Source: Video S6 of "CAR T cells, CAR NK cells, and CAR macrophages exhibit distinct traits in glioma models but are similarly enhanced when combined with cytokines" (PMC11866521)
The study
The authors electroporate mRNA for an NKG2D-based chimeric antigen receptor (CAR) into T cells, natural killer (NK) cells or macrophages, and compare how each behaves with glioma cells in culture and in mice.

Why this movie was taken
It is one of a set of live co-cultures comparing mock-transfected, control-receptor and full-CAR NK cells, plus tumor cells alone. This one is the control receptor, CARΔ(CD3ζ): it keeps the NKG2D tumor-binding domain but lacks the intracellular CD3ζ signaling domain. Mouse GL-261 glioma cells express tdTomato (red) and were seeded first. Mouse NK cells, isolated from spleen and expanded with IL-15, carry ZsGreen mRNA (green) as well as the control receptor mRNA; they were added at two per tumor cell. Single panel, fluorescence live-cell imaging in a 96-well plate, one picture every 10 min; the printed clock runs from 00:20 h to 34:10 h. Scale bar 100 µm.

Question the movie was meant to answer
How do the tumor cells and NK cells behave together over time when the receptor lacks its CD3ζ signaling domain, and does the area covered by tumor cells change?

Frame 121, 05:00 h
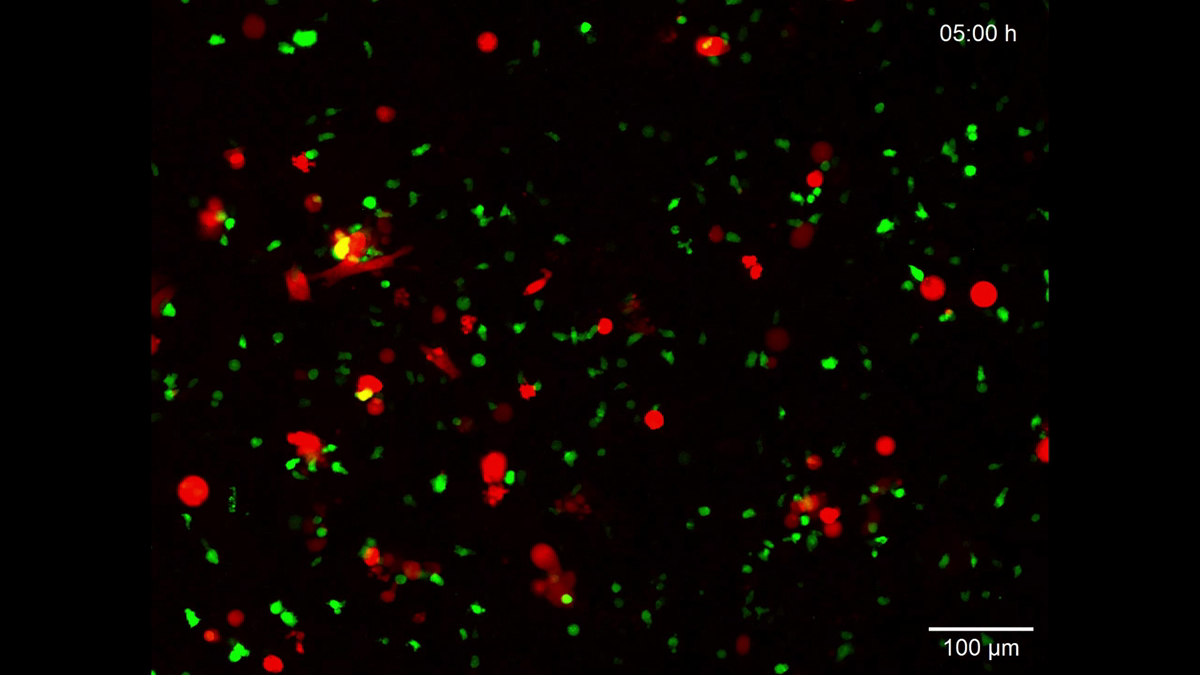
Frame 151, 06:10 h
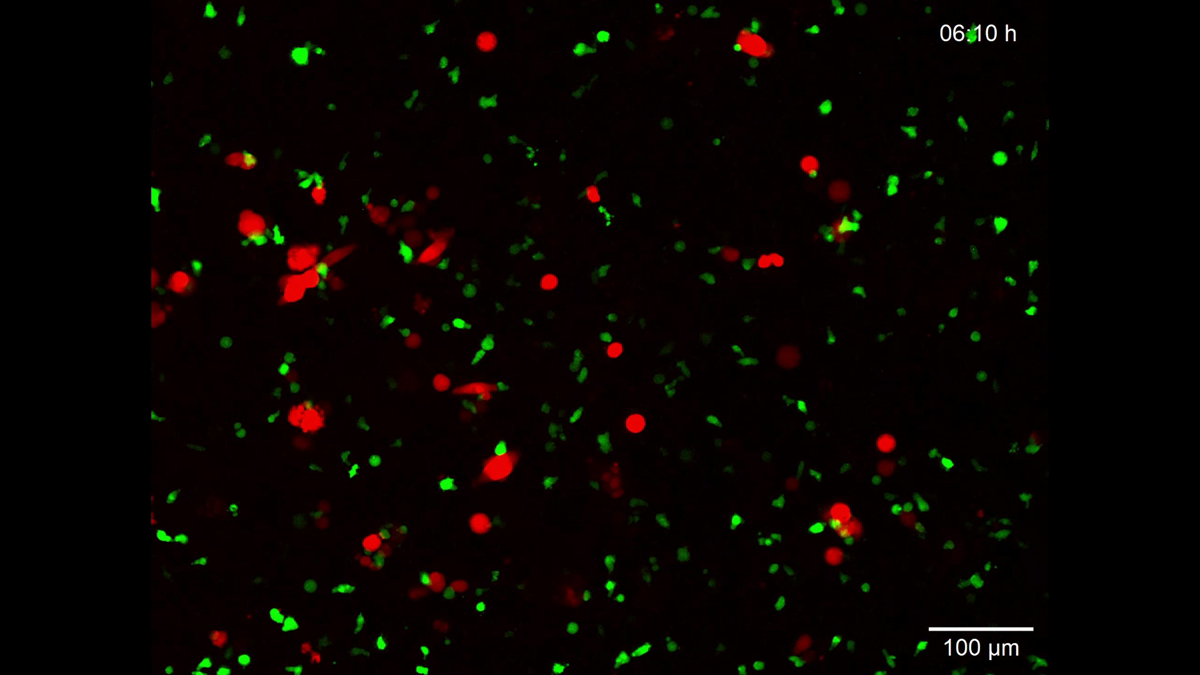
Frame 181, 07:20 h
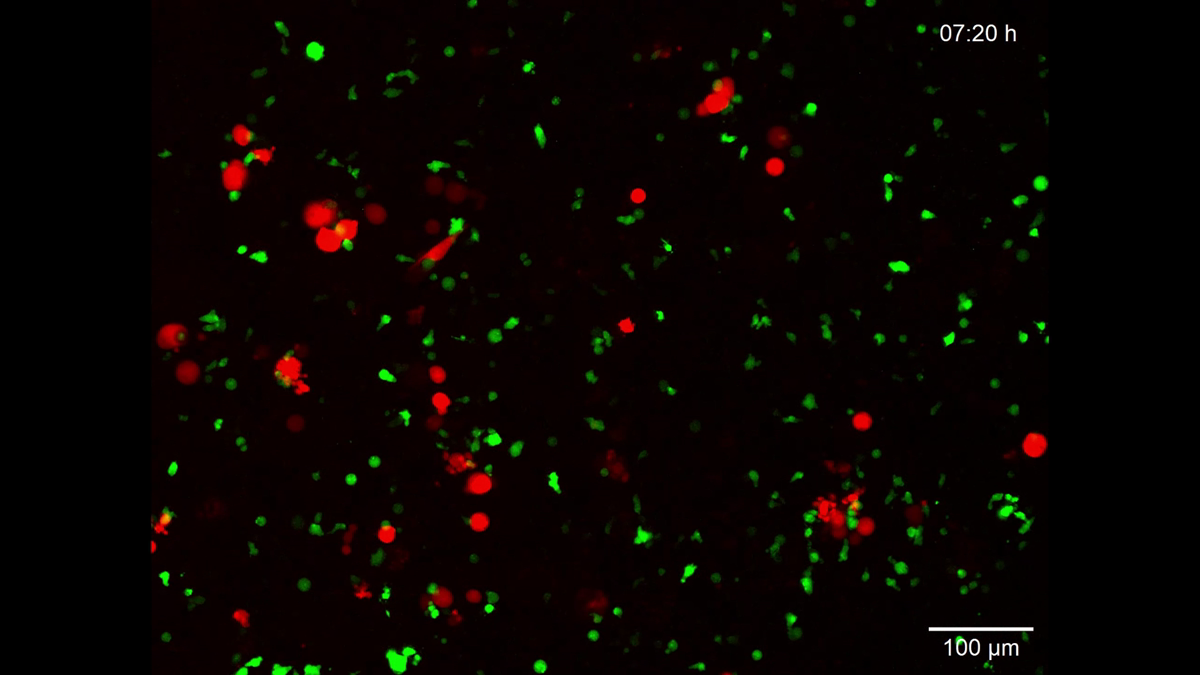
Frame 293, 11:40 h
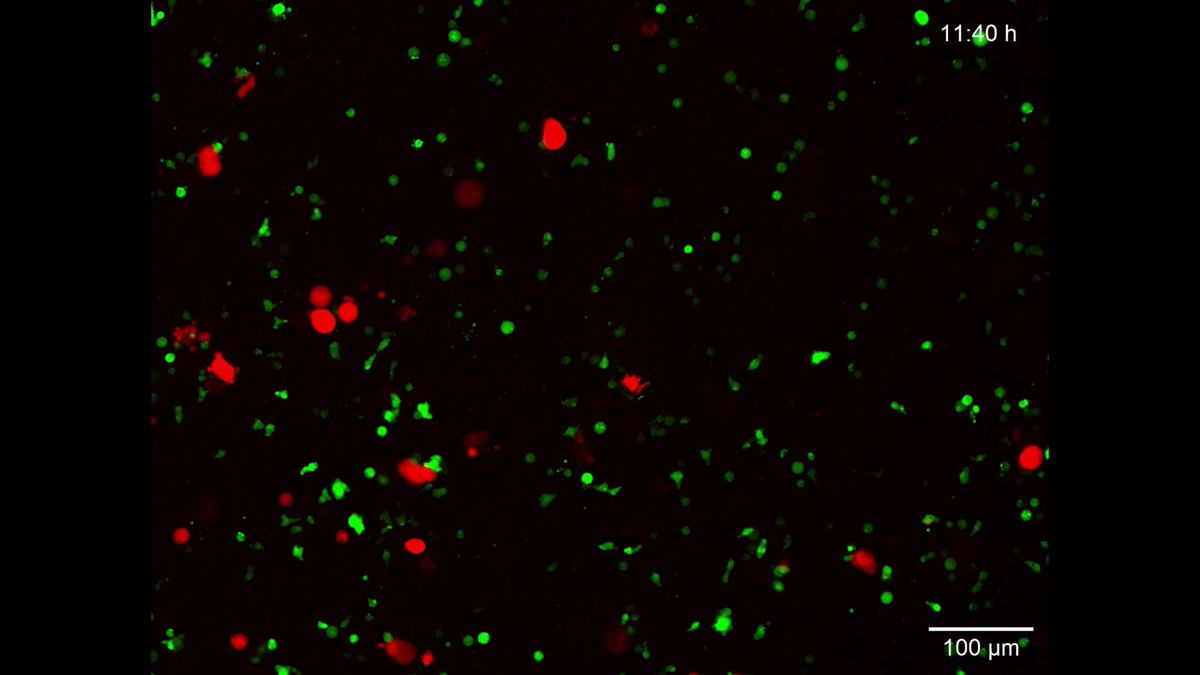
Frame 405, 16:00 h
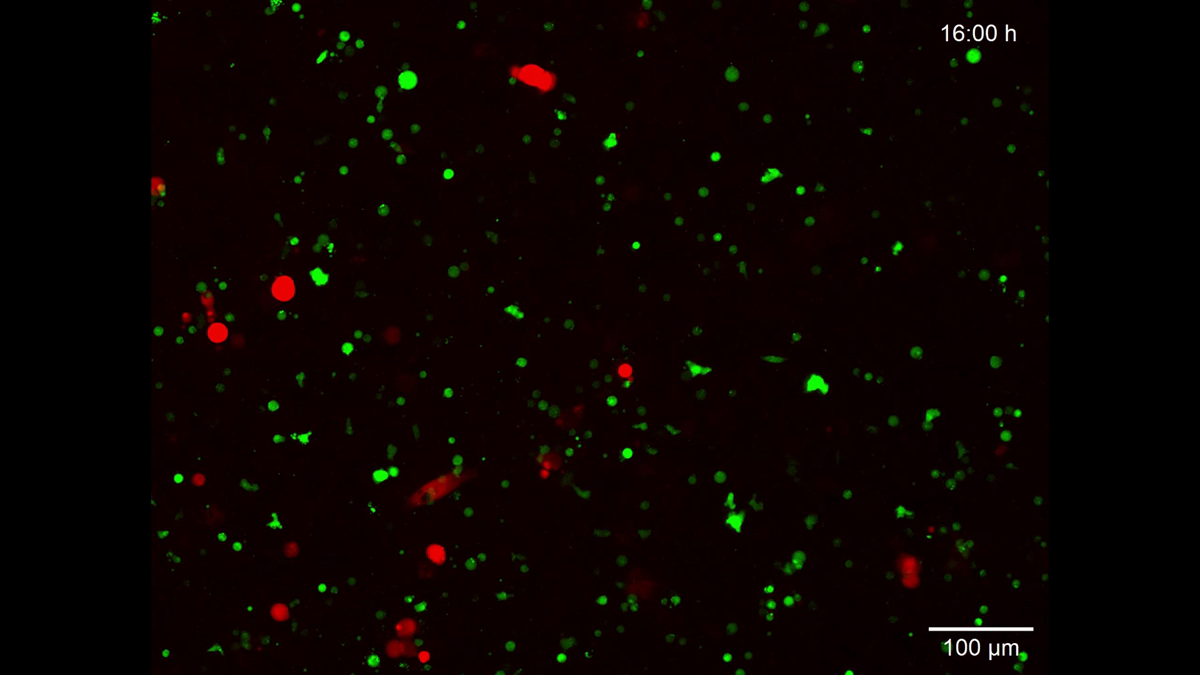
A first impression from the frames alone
One glioma cell re-spreads after three NK-associated collapses before a fourth appears lethal. Seen: the cell contracts under NK contact at about 04:40, 06:50 and 11:30. It is extended again by 06:40, 10:40 and 16:00, then collapses at 18:20 to a small bright sphere plus a dim remnant. Re-spreading needs adhesion and actin, so the first three hits were sublethal. Established: perforin pores can be repaired, and damage from hits spaced far apart fades in cytotoxic T cell assays. Inference: the hours between contacts allow recovery, and the last hit exceeds repair. The alternatives are spontaneous rounding cycles, or identity mix-up with a hidden neighbour, since bleb clusters appear beside it.

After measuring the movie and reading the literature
Glioma clump loses bodies stepwise; the remainder re-spreads
In one followed object, what looked like a single tumor cell surviving three natural killer cell attacks is probably a tight clump that lost a blebbing, cell-sized body each of three times, while what was left rounded up and spread out again.

The number of cells in this object cannot be tested, because no nuclei are labelled, and neither can the cause of its contractions. Everything below rests on one object in one well.

The shape changes the first reader reported are real. Followed through every picture, the object contracts at 04:40, 06:50-07:20, 11:30 and 18:20, and spreads again after the first three.

The still frames hid that a blebbing red body comes away in 3 of these 3 survived contractions, at 04:50, 07:00 and 12:40-12:50. These bodies hold 64k, 62k and 59k of red, at the large end of round bodies in the field. The survivor's red, measured when extended, falls 193k, 153k, 111k, 74k. The direction is secure but the bookkeeping is not exact: shed bodies exceed the survivor's losses, sums overshoot by up to 19%, round bodies saturate, and an undisturbed CAR-well spindle drifted 25%.

Before the first event the object looks double, a bright oval beside a dim fan, where several cells had gathered. At 17:40 the apparently single spindle comes apart into two linked bodies, and both die. In the CAR-NK well, two separate bodies came to look like one smooth spindle, so outline alone cannot certify one cell.

The best reading, at about 0.7, is a clump that loses one member at a time while the rest rounds and re-spreads. A single large cell casting off fragments remains possible at about 0.2: no boundary is visible at 06:40 or 16:20. One intact cell absorbing three sublethal hits is not supported. The last survivor, which carries vacuole-like holes, did round and re-spread at the third event; whether it was damaged is untested.

NK contact does not time the collapses: green touches the object in 90% of pictures, against 47% by chance. Rounding as such is commoner with NK cells. An automatic detector found 19 events in 70 spread-object hours here, 6 in 21 in the mock well, 15 in 81 in the CAR well and 12 in 473 without NK cells. It found only 2 of the 4 known contractions and its re-spreading flags proved unreliable.

The paper plots only confluence and bulk lysis for these cultures and its text does not mention survivors or re-spreading. Reversible damage by killer T cells is established with proper reporters. Survival of one member of a cell-in-cell pair is published too, though reported absent in glioblastoma. What is left is one descriptive case, which a nuclear label and z-stacks could settle.

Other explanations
(1) One large or multinucleate cell casts off big fragments and survives (about 0.2). For: smooth outline, similar-sized pieces, red roughly conserved at separation. Against: the pieces bleb and round like dying cells; two-part look before the first event. Not excluded without nuclei.
(2) The first reader's version, one intact cell takes three sublethal hits (about 0.05). Against: a body is shed in 3 of 3 and red falls 193k -> 74k. Reversible damage to the survivor in addition is not excluded.
(3) Transient cell-in-cell, a sub-form of the clump reading (about 0.1 of it). Against: glioblastoma reported not to form these; no membrane label.
(4) Spontaneous rounding. Detected rounding is about 0.27/h here, 0.29 mock, 0.19 CAR, 0.025 tumor-alone, so it is roughly 7- to 11-fold rarer without NK cells but not absent: 5 of 12 tumor-alone events are flagged as re-spreading. The detector found only 2 of the 4 known contractions, and its re-spread flags on the tracked object (04:50, 07:30) are false, made by merging with the shed body, so re-spread counts are not used.
(5) Drift, bleaching, display scaling: drift is a few px after the first hour; the first shed sphere stays 59-65k from 05:10 to 07:40. Not sufficient.

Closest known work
Nearest opened: PMC8410835 (passages), additive cytotoxicity. Same: targets survive contacts and later die. Differs: T cells in 3D, calcium, nuclear-leak and DNA-damage reporters, perforin-deficient controls, damage half-life 56.7 min; the passages read do not describe shed bodies.
PMC9489212 (opened, passages), transient cell-in-cell. Same: outer member dies, inner survives and disperses. Differs: mainly T-cell induced (IFNγ-stimulated NK cells less), nuclei and membranes labelled; glioblastoma reported not to form them.
Not opened, abstracts only: PMC13396504 (repair of perforin damage), PMC8990014 (CHMP2A and NK killing of glioblastoma stem cells), PMC1828617 (NK serial killing).
Left as new: only a single descriptive case in a mouse glioma/NK co-culture, of a clump-like object losing three bodies and re-spreading after each. No mechanism.

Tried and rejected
NK contact as a timing marker: rejected, contact is present at 90% of time points. Bleaching as cause of the steps: rejected on the first shed sphere and the 111k plateau. Smooth outline as proof of one cell: rejected on one CAR-well case. Late spread-object counts per well (1-5 from 05:00 on): too few to compare. Automatic re-spread counts: rejected, false flags on the tracked object; detector sensitivity 2 of 4. Exact red bookkeeping: rejected, saturation and up to 25% drift in an undisturbed cell.

